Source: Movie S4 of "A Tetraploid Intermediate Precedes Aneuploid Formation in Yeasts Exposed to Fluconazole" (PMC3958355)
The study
The authors follow diploid Candida albicans yeast cells during exposure to the antifungal fluconazole, which blocks ergosterol synthesis, and use flow cytometry and live microscopy to ask how the drug affects growth, division and DNA content.

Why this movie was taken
It belongs to the time-lapse series of cells exposed to fluconazole for several hours, made to look for early cellular defects. Cells express Nop1-GFP (green), a nucleolar protein used to follow the nucleolus; it does not show the whole nucleus or measure DNA. The grey transmitted-light image (phase contrast according to the text) shows cell outlines and buds. It is a single panel. Cells adhere in a microfluidic chamber under flowing medium; the methods give 10 µg/ml drug and five z-planes 0.5 µm apart every 5 min, but the interval between frames of this file is not confirmed. No clock or scale bar is visible in the frames supplied.

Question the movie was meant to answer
How do budding, cell separation and the number and position of nucleoli change over time in cells exposed to fluconazole?

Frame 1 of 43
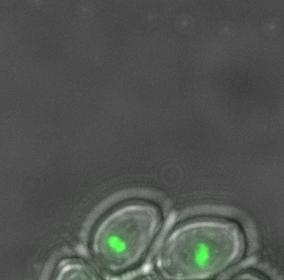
Candida albicans grows as a yeast by budding. A mother cell builds a daughter by polarised wall and membrane growth, replicates its DNA, sends one nucleus through the neck, then lays down a septum that is digested so the two part. The nucleolus, where ribosomal RNA is made around the rDNA repeats, normally divides with the nucleus, so Nop1-GFP should go from one body to two, one on each side of the neck. It reports the nucleolus only, not the whole nucleus or DNA content. Fluconazole inhibits Erg11, depleting ergosterol and building up abnormal sterols in the membranes on which growth, cytokinesis and secretion depend. The experiment asks whether budding, separation and nucleolar segregation stay coupled under that stress.

At the start, two ovoid cells at the edge of an adherent cluster each hold one compact nucleolus and show no obvious bud, which fits a stage before bud emergence, probably G1, although a bud hidden beneath or beyond the field can't be excluded. Both nucleoli are somewhat elongated, which alone does not indicate division. The walls of the two cells lie close together, but whether they are mother and daughter or merely neighbours is unclear. Nothing yet looks abnormal, and the time already spent in drug is unknown.

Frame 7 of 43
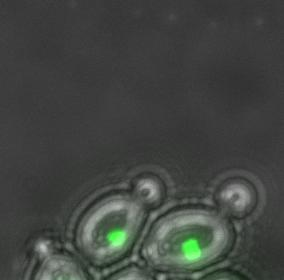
Both cells have left the unbudded stage and are building daughters, which supports the earlier reading that they were in or near late G1. Each mother first pushes out a small bulge at its outward-facing pole, and the two emerge almost together. The bulges then swell into rounded buds joined to the mothers by narrow necks, while the mothers change little in size. In budding yeasts, Cdc42 selects such a site, septins form a collar there, and actin-guided secretion delivers membrane and wall enzymes. The drug has therefore not blocked polarised growth here, perhaps because enough ergosterol remains.

Each mother still keeps one compact nucleolus, well away from the neck, and neither bud shows Nop1-GFP. This is expected before nuclear division and is not yet a segregation defect. The nucleoli shift and change outline without splitting, so their earlier elongation was not division. A neighbouring cell may also be starting a bud.

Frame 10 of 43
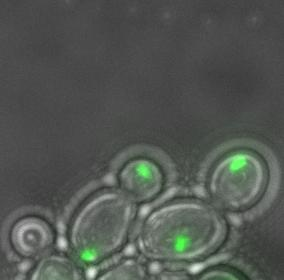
Both mother cells have now divided their nucleoli and delivered one to each bud, so nuclear segregation still works in this cycle under drug. The smaller-budded cell goes first: its Nop1-GFP splits into a body in the mother and an elongated one at the neck, which enters the bud and ends near its tip as the mother's share moves to the opposite pole. In the other cell the nucleolus stays single longer, then draws out a tapered extension; one frame later its larger bud holds a nucleolus too. This fits anaphase, when an elongating spindle probably pulls the nucleus apart within its intact envelope. In *S. cerevisiae*, rDNA is among the last DNA to separate, helped by condensin and Cdc14, which could explain the stretched shape.

The buds keep enlarging but remain attached; septation can't be judged. The neighbour's suspected bud is now confirmed, still without visible Nop1-GFP. Two nucleoli per mother-bud pair is normal here, and doesn't prove equal DNA shares.

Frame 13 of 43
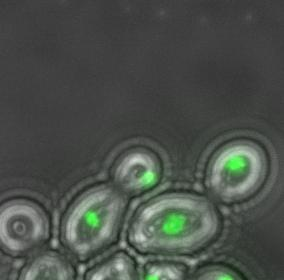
Both mother-bud pairs appear to be leaving mitosis: the mothers' nucleoli leave the far poles and return to mid-cell within one frame, then stay near there. This quick recoil is what one would expect when the anaphase spindle disassembles and stops pushing the nuclei apart, although the spindle is not labelled. The bud nucleoli also leave the tips, one settling along the bud's side and the other moving slightly inward. The larger mother's nucleolus broadens, perhaps as rDNA decondenses and ribosome production resumes, but rotation or focus could contribute.

Each compartment keeps one nucleolus, so segregation has held. The buds enlarge only modestly and remain joined to their mothers. Attachment this soon after mitosis is not yet a separation defect, since septum building and digestion come later, and these images cannot show whether cytoplasm is still shared. The neighbour's bud grows clearly but still lacks visible Nop1-GFP, so growth continues under drug before its nucleolus arrives.

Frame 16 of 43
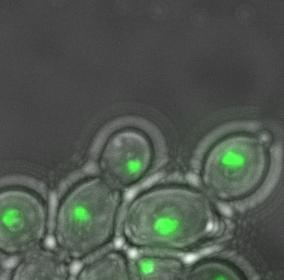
The larger daughter starts a new budding cycle before it has visibly parted from its mother. Its outward pole sharpens into a point, then a small bump appears there, probably where Cdc42 and actin have refocused secretion. A bright, bulging spot on the mother beside the old neck may be her next bud, but its outline is still unclear. Both keep one nucleolus, as expected this early. Continued contact could mean delayed septum digestion, or simply walls that remain touching after cytokinesis. If separation has failed, this budding would show that the cell cycle can restart without it.

The neighbour now divides its nucleolus: Nop1-GFP stretches through the neck, reaches the bud's far side, then compacts and moves inward, repeating the earlier anaphase and recoil. The mother's share is not clearly seen afterward, so equal segregation can't be confirmed.

The smaller daughter and its mother stay joined and show no new bud; some of the daughter's apparent growth may reflect a focus change.

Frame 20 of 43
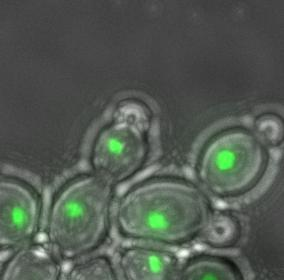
The larger mother and her daughter are now both well into a second round of budding while still in contact at the old neck. The bright spot beside that neck is confirmed as the mother's new bud: it swells from a bulge into a round bud while the daughter's distal bump enlarges alongside it. Their near-synchronous budding suggests that both passed Start at about the same time. It could mean incomplete separation has left them sharing cytoplasm and cyclin-Cdk signals, but two independent, similarly sized cells could also keep pace.

The smaller daughter follows: a cap forms at her outward pole, then rounds into a bud, showing that polarised secretion still works under drug. Her nucleolus shifts from the cell's side toward its middle, perhaps through nuclear movement or cell rotation. Her mother shows no clear bud, though crowding could hide one.

Each cell body in these two pairs still has one compact nucleolus, and the new buds have no visible Nop1-GFP, as expected before anaphase. No segregation error is visible; prolonged attachment is the feature to follow.

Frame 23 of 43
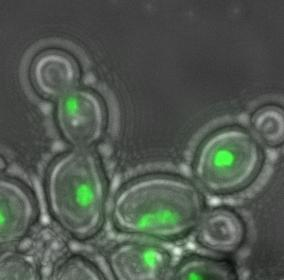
The smaller mother and daughter are still mechanically joined: they swing together as one unit, keeping a narrow neck between them, where merely touching cells would probably have slid apart. This strengthens the case for failed or delayed separation, though a closed septum could still divide their cytoplasm. The turn also shows the daughter's round bud in profile, so part of its apparent enlargement comes from the new view. No bud can be assigned to her mother, but a small new compartment without Nop1-GFP now swells in the crevice beneath her base. It may be her bud or a crowded neighbour's, and its growth may help push the chain upright. The chain itself holds two nucleoli in three compartments. The daughter's nucleolus now lies elongated beside her bud neck, probably as her nucleus is positioned for division.

In the larger mother, the compact nucleolus stretches irregularly, then spreads into two connected lobes along her side while her bud remains without visible Nop1-GFP. This may be early anaphase beginning inside the mother body, or nucleolar reshaping without division; a segregation error can't yet be called. Her daughter's nucleolus stays compact, so their nucleolar behaviour is less synchronous than their budding, even as both buds grow.

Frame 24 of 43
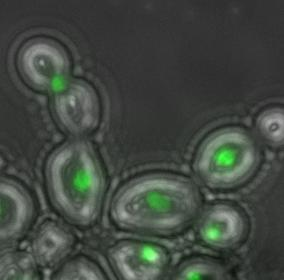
The larger mother has now divided her nucleolus: one Nop1-GFP body lies inside her bud, near the neck, and one remains in her cell centre. The two lobes were therefore probably a nucleolus being drawn apart in anaphase, which makes reshaping without division less likely. Transfer took no more than one frame interval, so the spindle machinery still seems able to work in this second cycle under drug. Her share is dimmer and broader, but a focus change prevents reading this as unequal rDNA. Her attached daughter keeps one compact nucleolus and an empty bud, so the pair's mitoses are out of step, which weakens the case for shared cell-cycle signals.

The smaller daughter's nucleolus has moved into her bud neck as a single compact body, with none visible behind it. Her nucleus may be entering anaphase, or the whole nucleolus may be passing into the bud; only a later split can tell. Her own mother keeps one nucleolus and stays attached at the old neck.

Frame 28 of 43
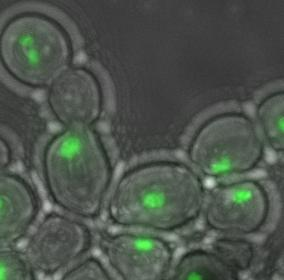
Both nuclei in the chain of three now attempt mitosis almost together, and neither partitions normally. In the smaller daughter, the body held in the neck splits; one part goes to the bud's tip while the other stays at the neck, then enters the bud too. The two lie close together there and her own compartment keeps no visible Nop1-GFP. Their combined signal roughly equals that of the single body before the split, which argues against a hidden share. Her nucleus probably moved too far into the bud before anaphase, although DNA content is unmeasured.

One frame after her split begins, her attached mother's nucleolus draws out into two connected lobes, still inside the mother, then swings to the old neck and rounds up as one body. Its signal does not fall, whereas the larger mother's fell by more than half when she divided. The likeliest reading is an anaphase attempted without a usable bud that then collapsed, as *C. albicans* nuclei do in other drug-stressed cells (PMC6854041); reshaping without anaphase is possible. The chain now holds one, none and two nucleoli. The near-synchrony fits shared cytoplasm, though the larger daughter stretches her nucleolus at the same time.

She delivers one share to her bud and keeps one, so the error is not universal.

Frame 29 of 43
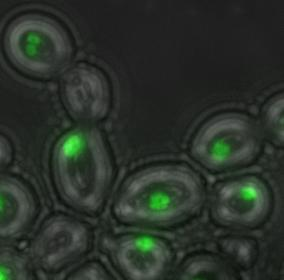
The missegregated state holds. The smaller daughter's bud still carries two Nop1-GFP bodies, now slightly closer together, while her own compartment remains without any. The focus has shifted and still reveals no nucleolus there, which makes a hidden one less likely, though not impossible. The two bodies stay distinguishable, so the nucleoli have not visibly fused, but whether they belong to two separate nuclei or one cannot be told from this marker. Neither has returned toward the neck, so no correction is visible yet. Her mother's single nucleolus waits beside the old neck without splitting or crossing it.

The larger daughter appears to be leaving mitosis: her nucleolus moves from the cell edge toward the middle, resembling the earlier recoil that probably follows spindle disassembly. Her mother and her mother's bud each keep one nucleolus. All these cells remain in contact, but the altered focus prevents any reading of septa or cell growth over this step.

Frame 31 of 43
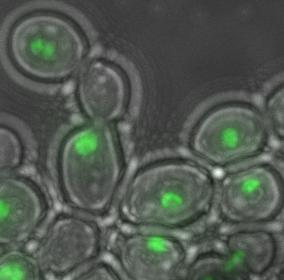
The chain of three keeps its missegregated state: the smaller daughter's own compartment shows no Nop1-GFP even in the new, sharper focus, which makes a hidden nucleolus there less likely. The two nucleoli in her bud now touch and lie along a different axis. The two nuclei may be coming to rest side by side, or sharing one envelope, but rotation could also bring them into line, and two lobes remain, so fusion is not shown. Her mother's single nucleolus stays parked by the old neck, and the three compartments remain attached.

The larger daughter's nucleolus continues inward and is now compact at mid-cell, which supports the mitotic-exit reading. Her mother's nucleolus looks like an open crescent, perhaps ordinary interphase rDNA looping, though focus contributes.

A crowded neighbour appears to be entering anaphase: a stretched Nop1-GFP body now spans the junction with its previously unlabelled bud. Nuclear division therefore still proceeds elsewhere under drug; its outcome is not yet known.

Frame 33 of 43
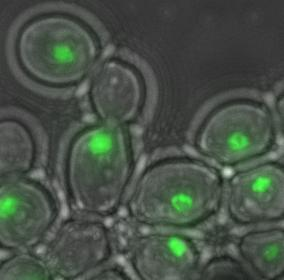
The two nucleoli in the smaller daughter's bud now appear as one compact Nop1-GFP body: the touching lobes become a single spot within one frame, and it stays single in the next. The bud may therefore hold one nucleus whose nucleoli have merged, either because its halves never fully separated or because two nuclei fused. That could raise ploidy, but overlap in depth would look similar, and DNA is not measured. The merged body also shifts modestly toward the bud neck without entering it, while the daughter's own compartment still lacks Nop1-GFP, so the missegregation is not corrected. Her attached mother's nucleolus stays undivided by the old neck, leaving one, none and one visible bodies along the chain.

The larger daughter's nucleolus opens into a ring, resembling her mother's crescent and supporting ordinary interphase rDNA reorganisation. The crowded neighbour delivers Nop1-GFP into its bud, where it compacts and moves inward; its mother's share isn't visible, so equal segregation remains unproven.

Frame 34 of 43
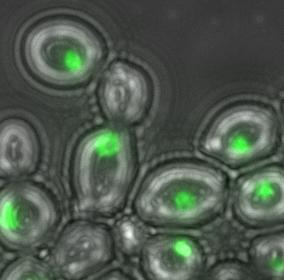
The chain of three keeps its missegregated state, with no visible correction over this interval. The smaller daughter still shows no Nop1-GFP at yet another focal depth, which further weakens the idea of a hidden nucleolus. Her bud keeps one compact nucleolar body for another frame, which favours merged or tightly apposed nucleoli over a momentary overlap but doesn't establish nuclear fusion. The bud is also clearly larger than the compartment that made it, probably because growth has continued where the nuclear material went, although viewing angle affects apparent size. Her mother's nucleolus is broader but still sits undivided beside the old neck.

In the other group, each cell still has one nucleolus. The larger daughter now shows a refractile spot at the end facing her mother, resembling the spot that came before her mother's second bud, so she may be starting another cycle. The open centres in the larger mother's and daughter's nucleoli are no longer visible, so my reading of those rings as interphase rDNA reorganisation should be held loosely: the strong focus change could explain it. For the same reason, the new pale interior zones can't be read as vacuoles swelling.

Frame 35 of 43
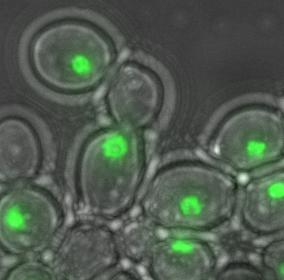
The chain of three still shows no correction of its missegregation. The smaller daughter lacks Nop1-GFP even with cell outlines now sharply focused, so a nucleolus hidden in her compartment looks less and less likely. Her bud keeps a single compact nucleolus, again fitting merged or tightly apposed products, though this can't reveal how many nuclei or how much DNA the bud holds.

Her mother's nucleolus remains undivided beside the old neck but now shows a small open centre, and the larger mother regains a horseshoe-shaped nucleolus. These shapes partly restore the reading of rDNA loops: frame 34's focus probably hid the openings. In *S. cerevisiae*, conspicuous rDNA loops are best known from cells held before anaphase (PMC9375157), so the shape alone doesn't place these nuclei in interphase. Neither body has stretched toward a bud, so there is no sign of new anaphase here.

The pale interior zones have vanished with refocusing, so they were probably not swelling vacuoles. The three compartments remain in contact, leaving septum closure and cytoplasmic sharing unresolved.

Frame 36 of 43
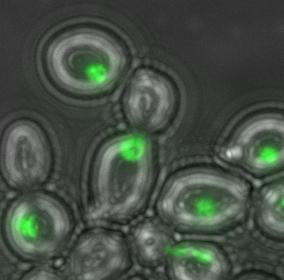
A crowded cell beside the larger mother-daughter group now appears to be entering anaphase: its short, compact nucleolus draws out within one frame into a long streak, its tapered end at the junction with a small adjoining compartment, probably its bud. An elongating spindle is probably pulling the nucleus toward that neck, with the rDNA trailing between its poles. The streak is still continuous, so one nucleolus being stretched or moved fits as well as division; whether a share stays in the mother is the point to watch.

The chain of three keeps its error: the middle compartment still lacks Nop1-GFP and the bud beyond it keeps one body. Their attached mother's nucleolus, now more clearly ring-shaped, stays close to the old neck without crossing. The larger daughter's refractile spot now bulges outward, which supports a new bud. At the cluster's edge, the cell that received the neighbour's nucleolus around frames 14–16 still holds it undivided, and its attached partner, probably its well-grown bud, has none visible.

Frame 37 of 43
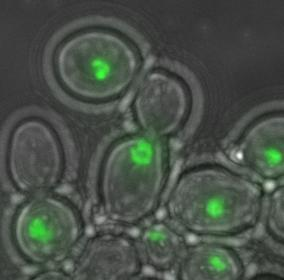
The crowded cell has completed the division suggested in the last frame: its streak has resolved into two Nop1-GFP bodies, one inside the small adjoining compartment and one still in the cell body. This confirms that compartment as its bud and favours true anaphase over transfer of an undivided nucleolus. The bud's share already lies beyond the neck, toward the far side, so the spindle probably extended across the neck and the rDNA separated within one frame interval. The cell has kept one body on each side, unlike the smaller daughter, so correct nucleolar partitioning is still possible under drug.

The chain of three shows no correction. Its middle compartment remains without a nucleolar body, and the mother's ring-shaped nucleolus stays beside the old neck. The distal bud's nucleolus now looks curved or two-lobed, which loosens the case for complete merging, although changed focus or rDNA looping could give the same shape. In the edge pair, one partner still lacks visible Nop1-GFP.

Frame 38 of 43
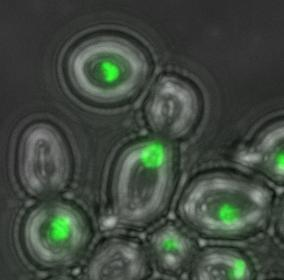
The crowded cell that has just divided its nucleolus is probably still in late anaphase. Its own share of Nop1-GFP now lies against the side away from the bud, drawn out along the cell edge, as if a long spindle is pushing that nucleus to the far pole. The bud's share has rounded up and sits slightly nearer the bud's middle. Each side still holds one body, so this cycle partitions its nucleoli correctly so far.

The chain of three stays uncorrected: the smaller daughter remains without Nop1-GFP at another focal depth, and her mother's nucleolus has not left the old neck. A refractile spot has appeared at the corner of the mother's opposite, basal pole and persists into this frame. It may be a new bud, perhaps hers, which would mean she can restart polarised growth while still joined to the empty daughter; crowding leaves its parent uncertain. The mother's nucleolar ring looks almost filled and the distal bud's nucleolus is notched, but the focus changed strongly, so neither shape shows rDNA reorganisation.

In the edge pair, the single nucleolus lies nearer mid-cell without stretching toward its partner, which still has none visible.

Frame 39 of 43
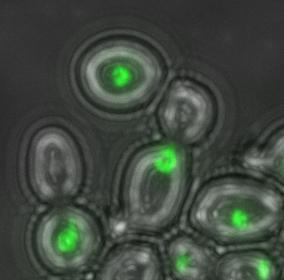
The edge pair may be starting nuclear division. The nucleolus in its labelled cell, compact one frame ago, now draws a narrow, fainter extension toward the neck it shares with its partner, perhaps as a spindle pulls rDNA toward the bud. It is still one continuous body and the partner remains without visible Nop1-GFP, so reshaping or rotation could also explain it.

In the chain of three, the mother's nucleolus, still open-centred, now tapers toward the old neck. A force on her nucleus directed at that neck is possible, but nothing has crossed, and one frame of tapering isn't anaphase. Her daughter's compartment still shows no nucleolus, and the distal bud keeps one compact body, so the error persists.

The crowded dividing cell looks fully extended: its share stays at the far edge and the bud's again lies toward the side away from the neck, strengthening the late-anaphase reading. No recoil is visible yet. The pair also shifts among its neighbours.

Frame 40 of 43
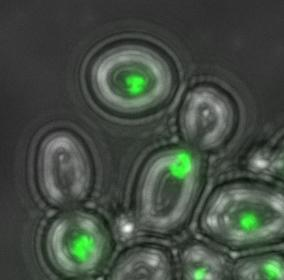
The large bud and the empty daughter now begin to come apart. Their spacing, steady until the last frame, grows by about a tenth as the daughter swings on the neck she shares with her mother, and a thin gap runs along the old contact. Septum digestion may be finishing there, although a pivot alone could open such a gap. The daughter's distance from her mother hardly changes, so that older joint holds.

Separation does not correct the error: the daughter's compartment remains without a nucleolus and the bud keeps one notched body. Her mother's nucleolus loses most of its taper and rounds into a ring, still beside the old neck, so no sustained pull through that neck is evident. The possible bud at the mother's basal pole is larger.

The edge pair has not entered anaphase: its nucleolus has withdrawn the narrow extension and is again one broad body, while its partner still shows no Nop1-GFP. The extension was more likely transient reshaping, nuclear movement or rotation.

The crowded dividing cell may be leaving mitosis. Its nucleolar share comes away from the far edge and broadens, as in the earlier recoils, while the bud keeps its own share without a clear recoil.

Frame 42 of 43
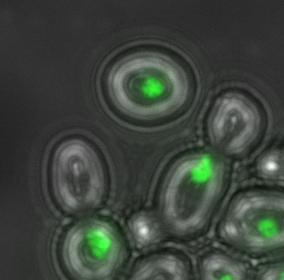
The missegregating chain is now coming apart on its distal side. The gap between the large bud and the compartment that made it becomes broad one frame after it appeared, then widens only slightly. The bud keeps its distance from the mother, so most of the opening comes from the empty daughter pivoting away on her old neck. Septum digestion has probably finished between them, releasing a cell that carries the merged or apposed nucleolar products and leaving a daughter with no visible Nop1-GFP. An out-of-focus link remains possible. Separation does not correct the error.

The mother still joins the empty daughter at the old neck. Her nucleolus fills in, then tapers toward that neck again, suggesting repeated movement or tethering there, but nothing crosses.

In the edge pair, the undivided nucleolus moves steadily from mid-cell toward its neck. Its nucleus may be positioning before anaphase, though cell rotation could contribute; the partner still lacks Nop1-GFP. The crowded dividing cell is drifting out of view, so its mitotic exit can't be followed.

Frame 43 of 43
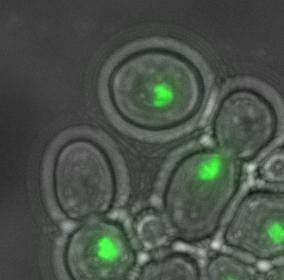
The released cell stays apart from the compartment that made it: with the walls now in sharper focus, a gap still divides the large former bud from the empty daughter. This makes real separation likelier than an out-of-focus link. The freed cell keeps one notched nucleolar body and shows no new bud. If that body comes from two merged nuclei, the cell could have gained ploidy, but Nop1-GFP can't show it.

The empty daughter still lacks a nucleolus and remains joined to her mother, and no cross-wall is evident at their old neck. Septation probably failed or stayed incomplete there, although a thin septum could be missed. The mother's nucleolus still tapers toward that neck without crossing. The refractile spot at her basal pole is now resolved as a small round bud, probably hers, though the edge cell also lies beside it. A second small round bud lies beside the larger mother, where the larger daughter's bulge had formed. Polarised budding therefore continues, including probably from a cell whose last mitosis did not partition.

The edge pair's nucleolus stops advancing and is compact, lying slightly farther from the neck, so positioning before anaphase is not supported yet. The movie ends with the missegregation uncorrected, though other cells here divided their nucleoli normally.

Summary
Budding yeasts keep growth, nuclear division and separation in step: a mother builds a bud, sends one nucleus through the neck, then septates. Here, under fluconazole, that coordination held for the first cycle and then failed in one lineage. Two unbudded cells made buds by frame 7, partitioned their Nop1-GFP by frame 10 and appeared to leave mitosis by frame 13. By frame 20 both daughters and the larger mother had budded again without visibly separating. The larger pair partitioned nucleoli normally (frames 24–28). The smaller pair formed a three-compartment chain with two nucleoli, of the kind called a trimera in a synopsis of this study (PMC3958336). Between frames 24 and 28 its daughter put both nucleolar products into her bud, while her mother's nucleolus stretched into two lobes and returned to one body. The bud's two bodies appeared as one by frames 32–33. The bud began to come away at frame 40, leaving the empty daughter joined to her mother. If the methods' 5-minute interval applies, the movie spans about 3.5 hours.

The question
The movie answers this partly. Polarised budding continued throughout, with new buds still forming at frames 34–43. Nucleoli usually went from one to one per side (frames 10, 24 and 37). Separation was late or incomplete: the smaller pair swung as one unit by frame 23 and was still joined at frame 43. That chain went from two nucleoli in three compartments (frame 23) to one, none and two (frame 28), then one, none and one visible body. Attachment came before the error, but only one clear case is seen. A no-drug sister movie shows one nucleolus on each side of the neck but ends soon after division, so it gives no separation time. Without membrane, septum or DNA markers, this movie cannot establish drug causation, cytoplasmic sharing, nuclear number or ploidy.

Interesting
1. The smaller mother's nucleolus became two-lobed at frames 26–27, then single again without losing signal, and stayed at the old neck to the end. This probably was a collapsed mitosis: another recording from this study shows the same sequence, and *C. albicans* treated with another drug also recombines divided nucleoli (PMC6854041). I am fairly confident it did not partition, less so that a spindle acted. Tubulin and nuclear-envelope markers would test it, and photobleaching of cytoplasmic GFP would show whether mother and daughter share cytoplasm.

2. Two nucleoli in the released cell became one compact, notched body. This could be nuclear fusion, incomplete separation of one nucleus, or overlap in depth. Confidence in fusion is low. Histone and nuclear-envelope markers in full z-stacks, followed by tracking its progeny's DNA content, would decide.

3. In the edge pair, the labelled cell is the neighbour's daughter, which received its nucleolus around frame 14. Its well-grown partner still had none at frame 43, while its own nucleolus had become one of the brightest in view and stayed undivided. Growth outrunning mitosis is likelier than an earlier missegregation, but the partner formed partly outside the field. Tubulin and histone imaging from bud emergence would distinguish them.

